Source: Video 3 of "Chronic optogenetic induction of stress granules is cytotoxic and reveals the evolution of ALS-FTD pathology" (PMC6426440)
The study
The authors build a light-controlled version of G3BP1, a protein of stress granules (RNA-protein assemblies in the cytoplasm), to test whether such granules can be controlled in living cells without an external stressor, and what follows if so. In Opto-G3BP1, the N-terminal dimerization domain of G3BP1 is replaced by CRY2PHR, a plant domain that self-associates in blue light, plus a red fluorescent protein.

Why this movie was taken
It is part of comparing the light-controlled protein with conventional stress granules. Live U2OS cells were transiently transfected with Opto-G3BP1 and GFP-TIA1, a stress granule marker, and given a 5 ms blue laser pulse (about 2.5 MW/cm2). They were then imaged sequentially at 561 and 488 nm; the 488 nm imaging light also activates Opto-G3BP1. Panels, by their colours: left, GFP-TIA1 (green); middle, Opto-G3BP1 (red); right, merge. The printed clock runs from 0 to about 5 min, roughly 1 s per distinct frame. Whether the first frame precedes the pulse is not stated. Scale bar 10 µm.

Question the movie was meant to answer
Does the distribution of Opto-G3BP1 or GFP-TIA1 change under blue light, when and where, and how do the two compare?

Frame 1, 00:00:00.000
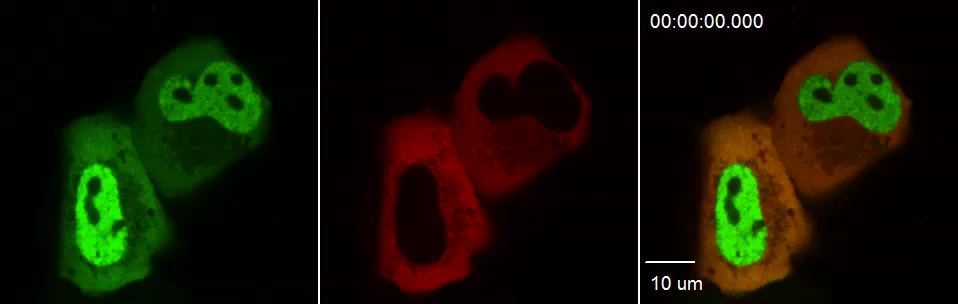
These two neighbouring U2OS cells hold both proteins in a dispersed, unassembled state, with no granules visible in either cytoplasm. Stress granules normally form when translation initiation stalls: mRNAs released from polysomes expose binding sites, and G3BP1, which dimerizes through its N-terminal domain and binds RNA through its C-terminal part, crosslinks them into a condensate that recruits proteins such as TIA1. In Opto-G3BP1, CRY2PHR replaces that dimerization domain, so blue light rather than stress should raise its valence. The experiment asks whether this clustering is enough to start assembly, and whether TIA1, which carries no light-sensitive domain, follows.

Opto-G3BP1 fills the cytoplasm evenly and is excluded from the nucleus, apart from small gaps that are probably vesicles or other organelles. GFP-TIA1, an RNA-binding protein that shuttles between compartments, is concentrated in the nucleoplasm, spares the nucleoli, and leaves a weaker diffuse cytoplasmic pool, the one immediately available to granules. The cell with the elongated nucleus contains more of both proteins than its neighbour with the lobed nucleus; if assembly depends on concentration, it may respond sooner or more strongly. Smooth cytoplasm indicates that overexpression alone has not triggered visible granules, though whether this frame precedes the pulse is unstated.

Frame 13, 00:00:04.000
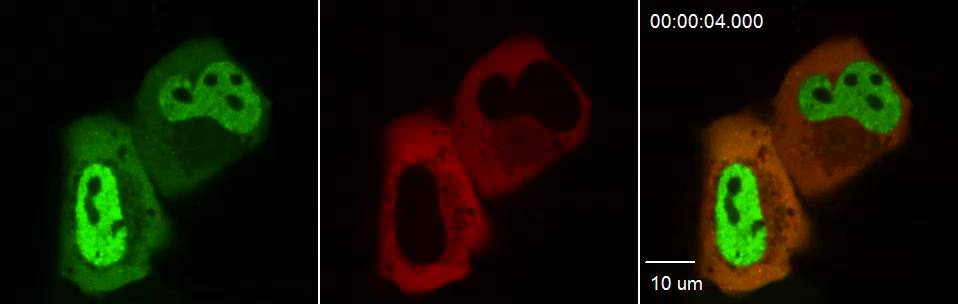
Opto-G3BP1 is probably just beginning to assemble, but the clusters are still at the limit of what can be resolved. In the cell with the higher expression, the previously smooth cytoplasm turns slightly grainy over these four seconds. A few faint specks are visible by about 2 s, and more by 4 s around the nucleus and toward the cell edges. The neighbour shows at most an occasional speck, which tentatively fits a concentration dependence.

In other work, CRY2 responds to blue light within seconds by forming oligomers. Small oligomers would stay invisible here until they bind shared RNAs and neighbouring complexes and grow into larger clusters, so the true start may precede the specks. Some graininess could still be noise, and only persistence and growth will settle this.

The specks are too faint to tell whether TIA1 joins at the same time or later. Its nuclear pool and weak cytoplasmic pool look unchanged, so no large-scale redistribution has occurred yet.

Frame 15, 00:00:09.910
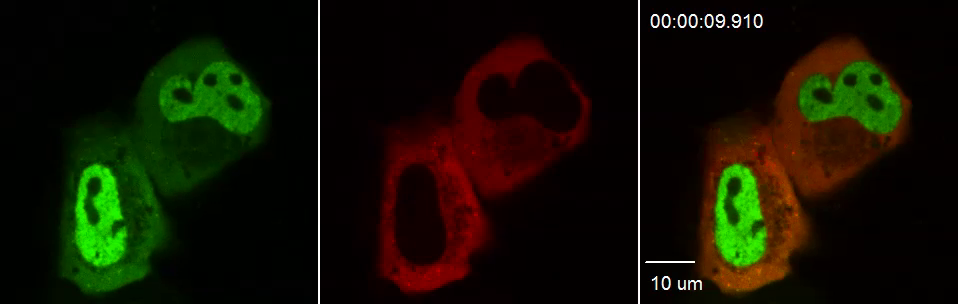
The blue pulse probably struck the cytoplasm above the elongated nucleus during this interval. Opto-G3BP1 and GFP-TIA1 both dim sharply there, while the cell keeps its shape and its nuclear TIA1 stays bright. Granules this small could not hold the missing protein, so bleaching explains the loss better than recruitment or retraction. The dimming grades into the surrounding cytoplasm, probably because bleached and unbleached molecules are mixing by diffusion. If so, the opening frames precede the pulse, and any early graininess more likely reflects activation by the 488 nm imaging light.

Opto-G3BP1 is now assembling more convincingly: discrete specks border the dimmed area and dot the cytoplasm farther away, and a few appear in the neighbour. Clusters outside the dimmed area fit continued activation by imaging light, with spreading of activated molecules also possible within the struck cell. Some specks carry faint TIA1 signal, suggesting early co-recruitment, but they are too small to establish which protein arrives first.

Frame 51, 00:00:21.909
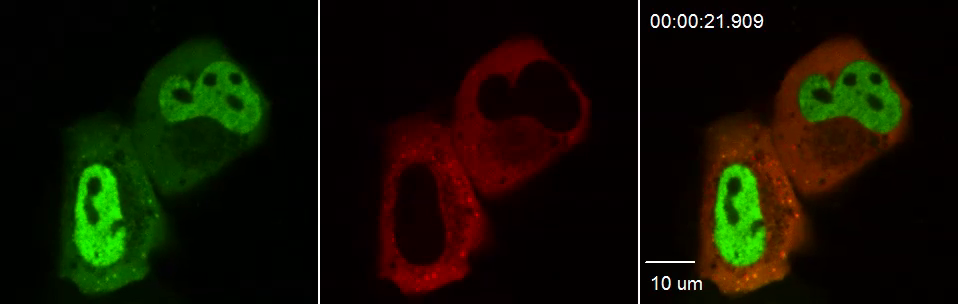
Opto-G3BP1 assembly is now established in the higher-expressing cell. Faint specks have become persistent, brighter puncta around the elongated nucleus, along the cell's flank and in the cytoplasm at its far end, so the earlier graininess was probably early assembly rather than just noise. The rise is gradual, as expected if small oligomers keep capturing diffuse protein and merging. Most Opto-G3BP1 is still dispersed.

GFP-TIA1 now marks many of the brighter puncta, especially at the flank and far end. With no light-sensitive domain, it is probably recruited through shared RNA or protein contacts, and from the cytoplasmic pool, since its nuclear signal shows no clear loss. Any lag behind Opto-G3BP1 is unresolved.

Both proteins partly refill the dimmed cytoplasm, supporting bleaching followed by diffusion, and puncta appear there too. The lower-expressing neighbour forms only a few specks, some fleeting or drifting out of focus, consistent with concentration dependence, although it may also have received less activating light.

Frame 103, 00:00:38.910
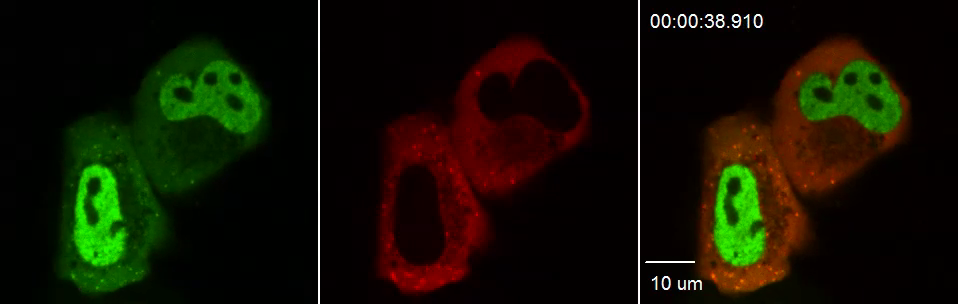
Opto-G3BP1 assembly is still in a phase of gradual nucleation and growth. The higher-expressing cell gains puncta throughout its cytoplasm, and existing ones brighten, but they stay small and separate within a large dispersed pool. Many sites are probably capturing protein in parallel, with little visible fusion so far.

The bleached cytoplasm above the elongated nucleus now holds distinct puncta, so bleaching hid part of the protein there without preventing assembly. Puncta are no denser there than elsewhere, which fits activation across the cell by imaging light.

The lower-expressing neighbour now clearly responds too: a punctum near its edge, beside the lobed nucleus, appears by about 25 s and persists, and several more follow along its lower margin. Its later, sparser response still fits concentration dependence.

GFP-TIA1 marks many puncta in the first cell and faintly marks the neighbour's edge punctum, so recruitment accompanies assembly in both. Its nuclear pool shows no clear loss, pointing to the cytoplasmic pool as the main source.

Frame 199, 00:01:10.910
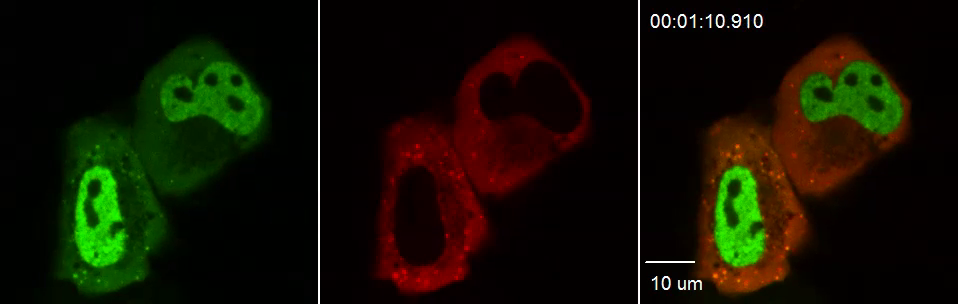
Opto-G3BP1 assemblies are shifting from mainly appearing to growing. In the higher-expressing cell, the number of clear puncta levels off at roughly 35–40, while their contrast over the surrounding cytoplasm keeps rising, most visibly above the elongated nucleus and at the cell's far end. Existing puncta are therefore gaining protein without an obvious fall in their number, so capture of diffuse protein explains this better than large-scale merging. Puncta above the nucleus gather and rearrange within seconds, so encounters are likely, but no single fusion can be followed securely. Much of the protein remains dispersed.

GFP-TIA1 sharpens in the same puncta, so co-assembly continues as they grow, while its nuclear pool still shows no clear loss. Above the nucleus, both proteins have returned to roughly 70–75% of their starting signal, as expected if bleached and unbleached molecules of both kinds mix through the cell; the flank of the same cell has dimmed in parallel, and the neighbour has not.

The lower-expressing neighbour still makes only sparse, small puncta. Its edge punctum stays bright to about 1:00, then fades by 1:06, through dissolution or drift out of focus, so this response remains weak.

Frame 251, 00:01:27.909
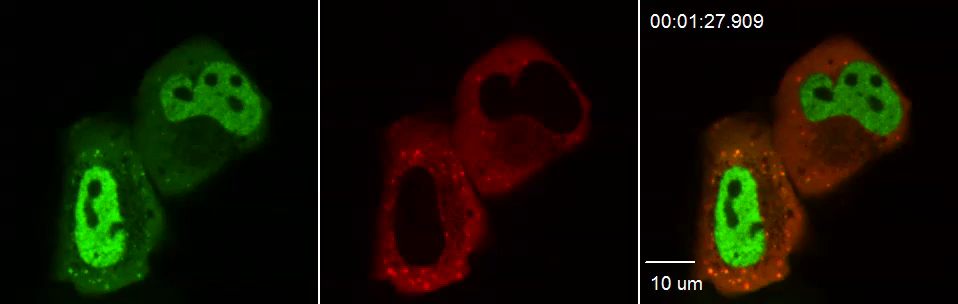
Opto-G3BP1 assembly in the higher-expressing cell continues only slowly: its puncta persist and move, with little change in number and a modest gain in contrast. The group above the elongated nucleus stays in place for the whole interval, while its members shift, pair and separate within seconds. Such close encounters could lead to merging, but none yields a lasting, clearly larger granule, so small assemblies are probably jostling in crowded cytoplasm and growing mostly by capturing diffuse protein.

The cell end above this group dims in both proteins. The neighbour dims and shrinks slightly over the same seconds, so a focus shift is a better explanation than depletion by the puncta, and changes in puncta number at this moment should be read with that in mind.

GFP-TIA1 stays with the brighter puncta as they move, consistent with sustained association, and its nuclear pool remains without visible loss. The neighbour forms a few specks near its lower margin, but most are still brief, so its response stays weak.

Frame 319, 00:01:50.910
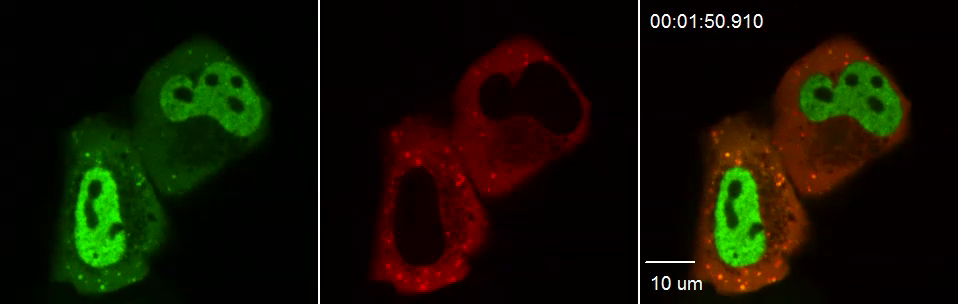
Opto-G3BP1 assemblies in the higher-expressing cell keep growing and regrouping, without an overall fall in number: roughly 35–40 clear puncta remain, and their contrast rises only slightly. The rearrangement is local. Along the flank facing the neighbour, scattered specks give way from about 1:36 to a tight group of brighter puncta, which stay separately resolvable to the end. Above the elongated nucleus, the earlier crowd thins to a few well-separated puncta. Merging, continued capture of diffuse protein and loss of small clusters could each contribute at these sites. Both cells also come back into sharper view over this interval, so drift through focus explains some of the gain. Touching without rounding into one body suggests that fusion, if it occurs, is slow or incomplete at this size.

GFP-TIA1 sharpens in the same flank puncta, so its recruitment keeps pace, with no clear nuclear loss.

The lower-expressing neighbour's puncta last longer now: at least two near its lower margin can be followed from about 1:34 to the end, and more dot its periphery. TIA1 marks these only faintly, through a smaller TIA1 pool, weaker recruitment, or both.

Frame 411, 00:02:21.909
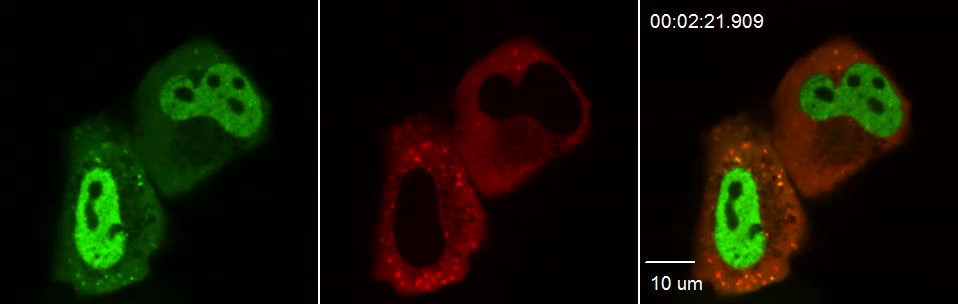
Assemblies in the higher-expressing cell rearrange while their total number and contrast stay nearly steady. Above the elongated nucleus, the few puncta become a fuller group from about 2:05, and more line the cell's flank, by movement into focus or by local nucleation and growth. The tight flank group facing the neighbour loosens into a short row of separate puncta, so close contact did not commit them to fusion. Small size, limited fluidity or obstruction by organelles could keep them apart. At the flank's lower edge, two puncta come together at about 2:14 and stay pressed against each other to the end of the interval, still with little TIA1; this pair is a candidate for merging.

GFP-TIA1 remains in many of the other puncta and stands out in the flank row, while its nuclear pool shows no clear loss.

The neighbour's lower-margin puncta, visible for about 45 s, fade from about 2:16. Both cells dim and narrow together at this moment, so loss of focus is more likely than dissolution, although weaker stability at lower Opto-G3BP1 concentration remains possible.

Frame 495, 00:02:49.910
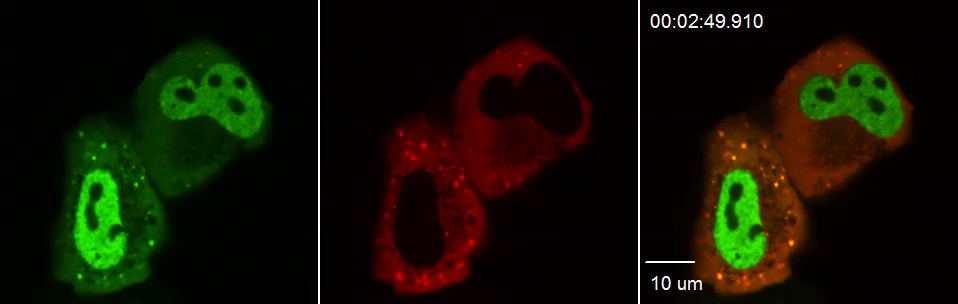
Assemblies in the higher-expressing cell are maturing: several become more compact and richer in TIA1, and two probably merge. At the flank's lower edge, the two touching puncta give way to one compact punctum by 2:26, with about the same total Opto-G3BP1 signal as the pair, as expected of fusion. Its GFP-TIA1 then more than doubles between about 2:25 and 2:50, while Opto-G3BP1 stays nearly level. This suggests TIA1 keeps accumulating after the scaffold has formed, although focus, and an Opto-G3BP1 display near its ceiling, could alter the balance.

Above the elongated nucleus, a body about twice as long as wide at 2:25 turns, shortens and becomes round by about 2:47. Shortening over some 20 s through several orientations fits slow fusion and rounding, as in a viscous liquid, better than rotation alone. Fusion is not inevitable: the flank pair facing the neighbour stays in contact for many seconds, then separates by 2:50.

Two puncta reappear near the neighbour's lower margin from about 2:34 as both cells return to focus; one weakens by 2:50 and the other remains. Nuclear TIA1 still shows no clear loss in either cell.

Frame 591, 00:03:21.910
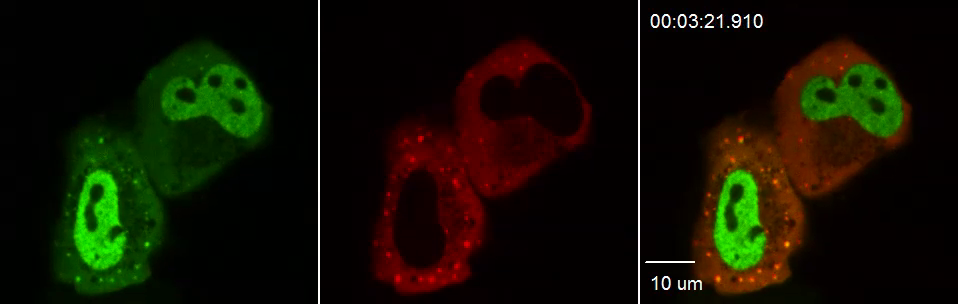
Opto-G3BP1 assembly in the higher-expressing cell appears to have reached a dynamic phase: puncta keep moving and exchanging neighbours, with little net growth. The TIA1-rich punctum at the flank's lower edge lasts throughout, so this assembly is stable for at least 50 s. The body that rounded above the elongated nucleus also stays compact and TIA1-rich for some 30 s, which supports lasting fusion over a passing change of orientation. At the cell's far end, a row of separate puncta containing both proteins becomes more distinct.

The flank pair facing the neighbour comes back into contact by about 3:00, and only one distinct punctum remains by 3:22. It is no brighter than its predecessors, so loss from focus or dissolution is as likely as fusion. Above the elongated nucleus, the group spreads into several puncta by 3:10, then thins. One shows offset Opto-G3BP1 and TIA1 signals at the end, probably from movement between the sequential exposures rather than demixing.

The neighbour's edge beside the lobed nucleus holds a brighter punctum from about 2:58 to 3:20, with detectable TIA1, which then weakens as both cells drift from focus. Recruitment therefore occurs there too. Nuclear TIA1 shows no clear loss.

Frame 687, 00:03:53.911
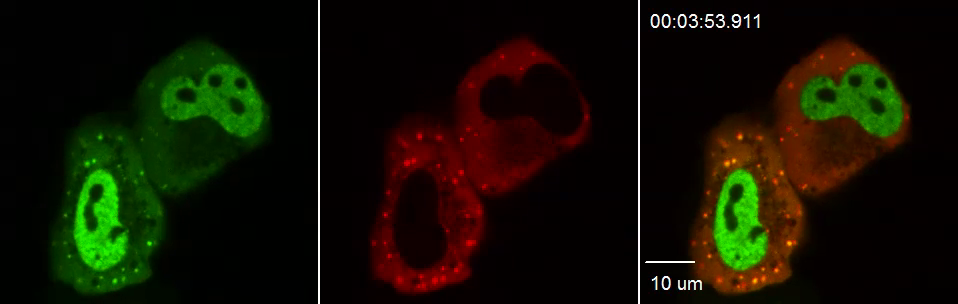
Assembly in the higher-expressing cell continues: the contrast of its puncta rises slowly, with their number unchanged. Just above the elongated nucleus, a second punctum joins an existing one by about 3:34, and the pair, rich in Opto-G3BP1 and increasingly in GFP-TIA1, persists to 3:54. Capture of diffuse protein or clustering of existing puncta could explain this, as could movement into focus. The two lie about 1 µm apart, touching at times yet staying distinct for about 20 s, so contact again does not bring rapid fusion.

The punctum with offset signals regains overlap by about 3:32, supporting movement between exposures over demixing. The flank punctum also endures, later with a smaller companion pressed against it. Its TIA1 signal falls by nearly half between about 3:24 and 3:42, then recovers by 3:46, while Opto-G3BP1 hardly changes. TIA1 might exchange in and out, but both cells leave and regain focus over the same seconds, so the swing may be optical.

The neighbour responds somewhat more steadily, with specks on the side facing the first cell from about 3:38 and others at its outer edge. These contain little visible TIA1. Nuclear TIA1 shows no clear loss.

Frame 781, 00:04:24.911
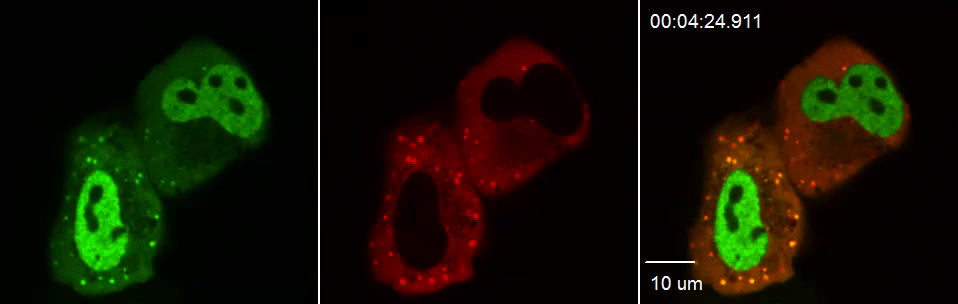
Assemblies in the higher-expressing cell now persist as separate, TIA1-rich bodies, with little net growth. Two puncta just above the elongated nucleus stay paired for the full 31 s, their gap opening and closing without lasting fusion. This extends the evidence that merging is often slow at this size, or that the puncta are held apart. Along the flank facing the neighbour, another pair gains GFP-TIA1 signal up to about 4:04 and keeps it, coming into close contact at about 4:05 and separating again. At the flank's lower edge, the companion becomes indistinguishable from the TIA1-rich punctum, leaving one main body by 4:25 with somewhat more Opto-G3BP1 than before; fusion is possible, but overlap or loss of focus would look the same.

Farther toward the cell end, the group thins after about 4:09, through movement out of focus or dissolution.

The neighbour's response is now more sustained: small puncta remain along its edge facing the first cell and its lower margin, and TIA1 is now detectable in several of them. Its outer-edge punctum brightens, then fades by 4:25. Nuclear TIA1 shows no clear loss.

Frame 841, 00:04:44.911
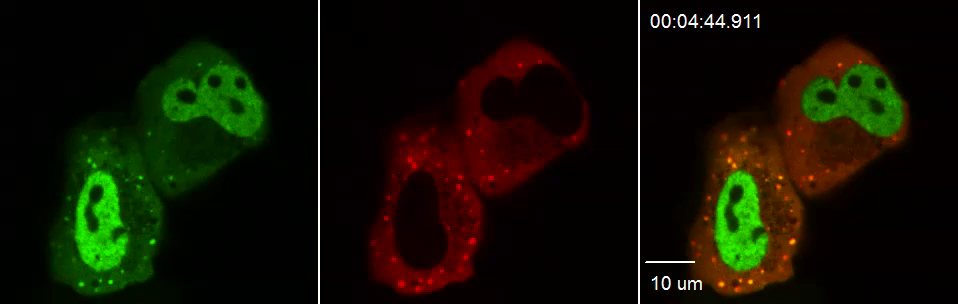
Assemblies in the higher-expressing cell hold near a steady state: the main TIA1-rich puncta persist with no clear net growth. The pair just above the elongated nucleus has now stayed distinct for about 70 s, most clearly in TIA1; its members shift orientation and gain a close neighbour by about 4:41 without fusing. The flank pair facing the neighbour also opens and closes its gap without merging. The punctum at the flank's lower edge remains the most prominent, but is elongated at times, so its companion may still be attached rather than fused. Puncta toward the cell's far end beyond the pair weaken as both cells drift slightly from focus, so dissolution need not be involved.

The neighbour now keeps a few assemblies for longer. Opto-G3BP1 puncta near the cleft of the lobed nucleus and on the side facing the first cell brighten by about 4:34 and persist, while smaller specks between them come and go. TIA1 marks several of them, more weakly than in the first cell. The neighbour's diffuse cytoplasmic TIA1 is about four-fifths of that in the first cell, so scarcity alone hardly explains this; smaller or younger assemblies probably hold less TIA1. Nuclear TIA1 shows no clear loss in either cell.

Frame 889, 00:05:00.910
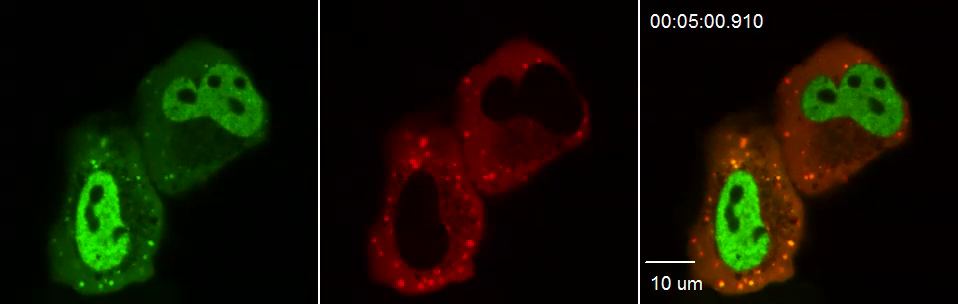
Assemblies in the higher-expressing cell are still rearranging while most persist. Near the cell end beyond the elongated nucleus, loosely scattered puncta draw together from about 4:48. By 4:50 they form a larger body rich in Opto-G3BP1, with relatively weak TIA1, that lasts to 5:01. It stays about one and a half times as long as wide, so clustering or partial fusion fits better than rapid liquid-like merging, though movement into focus could contribute. The TIA1-rich pair just above the nucleus, distinct for nearly 90 s, and the punctum at the flank's lower edge both endure.

The neighbour sustains its response: two puncta near its lower margin, on the side facing the first cell, touch at about 4:44–4:54, then separate again and remain side by side, both with TIA1.

Over five minutes, both cells moved from dispersed protein to puncta, earlier and more densely where expression was higher, which is also the cell that took the pulse. TIA1 joined many of them, without clear nuclear loss, while much Opto-G3BP1 stayed diffuse. In this study's companion movie, Opto-Control made no lasting cytoplasmic puncta after the same kind of pulse, so assembly depends on the G3BP1 part; a dark control would still be needed to establish light dependence here.

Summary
In Opto-G3BP1, light-driven CRY2PHR self-association replaces G3BP1's own dimerization, so clustering should raise the protein's valence while its C-terminal part still binds RNA. At 0:00 both U2OS cells hold it dispersed in the cytoplasm; GFP-TIA1 is mostly nuclear, with a weaker cytoplasmic pool. Faint graininess appears by about 4 s in the higher-expressing cell. A gap in the recording from 4 to 10 s, followed by a drop of about half in both proteins above its nucleus, marks the blue pulse; that region partly refills and forms puncta. Puncta containing TIA1 are established by 22 s and spread through the cytoplasm by 39 s. Their number then stays near 35–40, while their contrast roughly doubles by 4 min, so growth outweighs loss or addition. At least two probable fusions occur (2:26, 2:47), but other pairs touch for long periods without merging. The neighbour responds more sparsely and holds lasting puncta by the end. Both cells drift through focus about once a minute, which explains some apparent fading and reappearance. Much Opto-G3BP1 stays diffuse; nuclear TIA1 falls only 7–9% in both cells, as imaging bleaching alone could cause.

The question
Mostly answered. Both proteins redistribute from diffuse cytoplasm to puncta: compare 0:00 with 0:22 and 0:39, then 1:50 to 5:01. Puncta form across the cytoplasm of both cells, not only near the pulse site, and none are seen in nuclei. Nearly every clear Opto-G3BP1 punctum in the first cell contains TIA1. TIA1 enrichment starts weaker and lags: by 20–40 s it has made less of its eventual gain than Opto-G3BP1, and it catches up by about 3 min, though bleaching and display limits leave the exact order unsettled. Companion movies help with cause. Opto-Control, lacking G3BP1, makes no lasting cytoplasmic puncta after the same kind of pulse. Opto-G3BP1 cells given the pulse without repeated 488 nm imaging form puncta that peak at about 35 s and are mostly gone by 4.5 min. Persistence to 5 min here therefore fits continued activation by imaging light. Full composition is not tested.

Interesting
1. Expression level may set the response. The first cell starts with only about 1.3 times the neighbour's Opto-G3BP1 and 1.5 times its cytoplasmic TIA1, yet forms two to three times as many puncta, suggesting a steep threshold. It also took the pulse, so the cause is unsure; in the companion movie, however, an unbleached bright cell assembled almost as strongly as the struck one, and a dim one much less. Test: onset against starting intensity in many evenly lit cells.

2. Fusion is selective. Two bodies compact lastingly, one rounding over about 20 s, yet the pair above the elongated nucleus stays distinct from 3:34 to 5:01, about 1 µm apart. Viscosity, a surface layer or tethering to organelles could differ between assemblies. Moderately sure of the persistence; out-of-plane gaps are possible. Test: fast volumetric imaging, FRAP within puncta and organelle labelling.

3. TIA1 content varies. The flank's lower punctum more than doubles its TIA1 after compacting (2:25–2:50), loses nearly half and regains it (3:24–3:46), whereas the body formed by 4:50 is TIA1-poor. Recruitment may mature gradually or depend on RNA content. Low confidence in single puncta, because the dip coincides with a focus shift; the slow rise across the population is firmer. Test: simultaneous two-colour imaging, with poly(A) RNA labelling and RNA-binding mutants.

